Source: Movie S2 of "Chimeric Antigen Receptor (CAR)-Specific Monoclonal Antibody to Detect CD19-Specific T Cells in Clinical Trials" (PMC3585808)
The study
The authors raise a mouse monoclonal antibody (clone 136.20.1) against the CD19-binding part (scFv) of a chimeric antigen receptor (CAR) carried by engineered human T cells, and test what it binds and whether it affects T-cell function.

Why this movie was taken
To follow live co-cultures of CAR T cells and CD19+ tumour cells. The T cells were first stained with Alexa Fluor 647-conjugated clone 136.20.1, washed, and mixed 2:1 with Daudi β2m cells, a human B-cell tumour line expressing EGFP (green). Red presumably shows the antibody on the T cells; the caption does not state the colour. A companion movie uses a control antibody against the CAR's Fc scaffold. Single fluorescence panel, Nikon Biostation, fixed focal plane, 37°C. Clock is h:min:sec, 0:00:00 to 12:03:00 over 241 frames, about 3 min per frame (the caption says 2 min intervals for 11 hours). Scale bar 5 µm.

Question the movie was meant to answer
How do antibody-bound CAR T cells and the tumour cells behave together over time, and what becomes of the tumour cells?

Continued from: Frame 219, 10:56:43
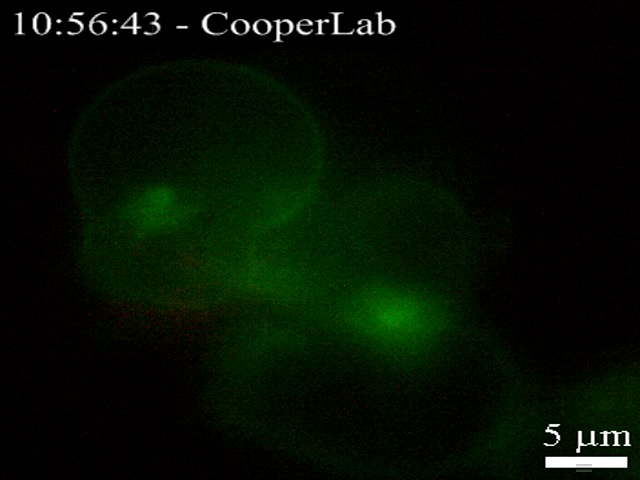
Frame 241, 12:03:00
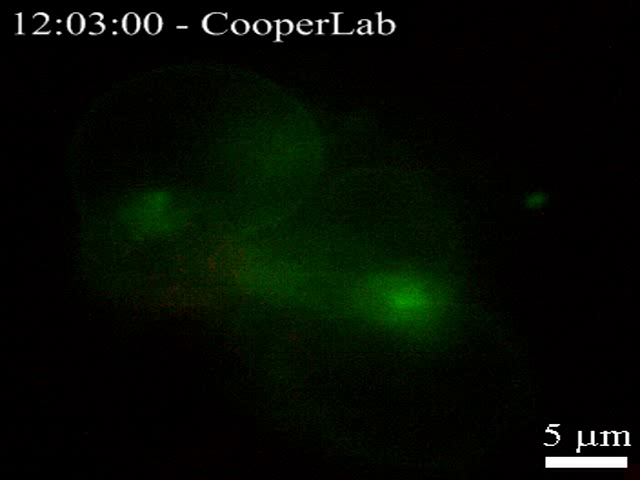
The ballooned tumour cell has stopped growing, and its cluster is largely static, as expected if these cells are dead or dying, although no sac visibly bursts. The balloon holds at about 16 µm for 66 minutes, and the EGFP patch at its neck keeps almost the same place and shape, unlike the rolling, crawling Daudi cells earlier. Such stillness could follow ATP or cytoskeletal failure, or simply firm packing. Another dim, thin-rimmed profile in the cluster spans about 18–19 µm without obvious label. It is probably a second swollen cell, but light stress or flattening could also enlarge cells, and no T-cell-free culture is shown.

The balloon's rim fades gradually but remains traceable. A newly arriving Daudi cell at 11:29 is far brighter than even the brightest EGFP patches in the cluster; the cluster may have leaked EGFP, or bleached during longer exposure.

Clone 136.20.1 shifts from the target's outer margin toward its junction with the neighbour by 11:17, then lingers as haze. The T cell may still be there, but transferred or internalised CAR would look similar. A 1–1.5 µm EGFP particle at the end could be a cell fragment. The movie supports prolonged contact and probable killing by ballooning, without proof of membrane rupture.

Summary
CAR T cells use an antibody-derived scFv to grip CD19 on B-lineage tumour cells; in other work, this triggers synapse formation and killing by perforin and granzymes. Here clone 136.20.1 occupies the scFv and reports where the bound CAR goes. A lone, intact Daudi cell about 12 µm across is present at 0:00. A labelled T cell arrives by 0:06, and another, with its roughly 9 µm body visible, lies against a second Daudi cell from 0:48. Its label shrinks from the whole cell to a cap by 1:24, then alternates for hours between beaded arcs and plates about 5–6 µm long (1:48, 2:09, 3:21, 5:16). This fits CAR microclusters at a lasting contact, though rotation, focus and transferred T-cell membrane contribute uncertainty. The target stretches toward the label at 3:24, probably under traction. Tumour cells then balloon one after another. A Daudi cell away from this contact buds a bulge at 3:15 that becomes a dim, thin-rimmed sac of about 17 µm by 5:13, while its EGFP falls much faster than its neighbours'. The neighbouring cell grows a similar lobe from 6:10, and the held target probably follows, its sphere reaching 17 µm by 10:41. The label disperses after 8:41, and a dim, nearly static cluster remains at 12:03.

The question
The movie answers this partly. Antibody-bound CAR T cells can still reach tumour cells and probably maintain contact for hours: labelled CAR sits on the same target at 1:51, 3:24 and 6:25. The T-cell body is clear only early, so some later label could be transferred membrane. Several tumour cells probably die by ballooning (3:15–5:13, 6:10–6:55, 9:41–10:41). The companion movie, with an antibody against the CAR's Fc scaffold, shows the same dim, thin-rimmed balloon on a Daudi cell beside a labelled T cell, and its caption describes a killing event marked by a fluorescent bleb. Confidence is fairly high for the first cell and moderate for the neighbour and the held target, because overlapping cells could mimic their spheres. No sac visibly bursts, no T cell is caught touching the first ballooning cell as its bulge forms, and neither movie shows tumour cells without T cells or T cells without bound antibody. The movie therefore fits continued killing but cannot show whether the antibody slows it.

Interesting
First, the held target keeps its EGFP and shows no clear bleb for about eight hours of probable contact, while another Daudi cell bulges by 3:15. This could mean a strong but poorly lethal synapse, perhaps because antibody blocks some CARs, or a label patch that outlasts its T cell. I am moderately confident of the attachment and unsure of its cause. Imaging calcium, perforin release and a T-cell membrane dye, with Fab or no antibody as controls, would test it.

Second, small labelled spots travel with Daudi cells away from the main contact (1:51–1:54), and specks sit on the first ballooning cell by 3:15. They could be T-cell membrane left by trogocytosis, or shed antibody; in other work, tumour cells do acquire CAR from CAR T cells this way (PMC10749292). Confidence is low to moderate. A second T-cell membrane marker, confocal z-stacks and flow cytometry of re-isolated Daudi cells would distinguish these.

Third, the ballooning is slow: the first sac widens from about 4 to 17 µm over nearly two hours with its rim intact. This could be water entry through limited membrane damage rather than abrupt lysis, or light stress. Confidence in damage is moderate and in its cause low. A membrane-impermeant DNA dye, a caspase reporter, and Daudi-only wells under the same illumination would separate these possibilities.

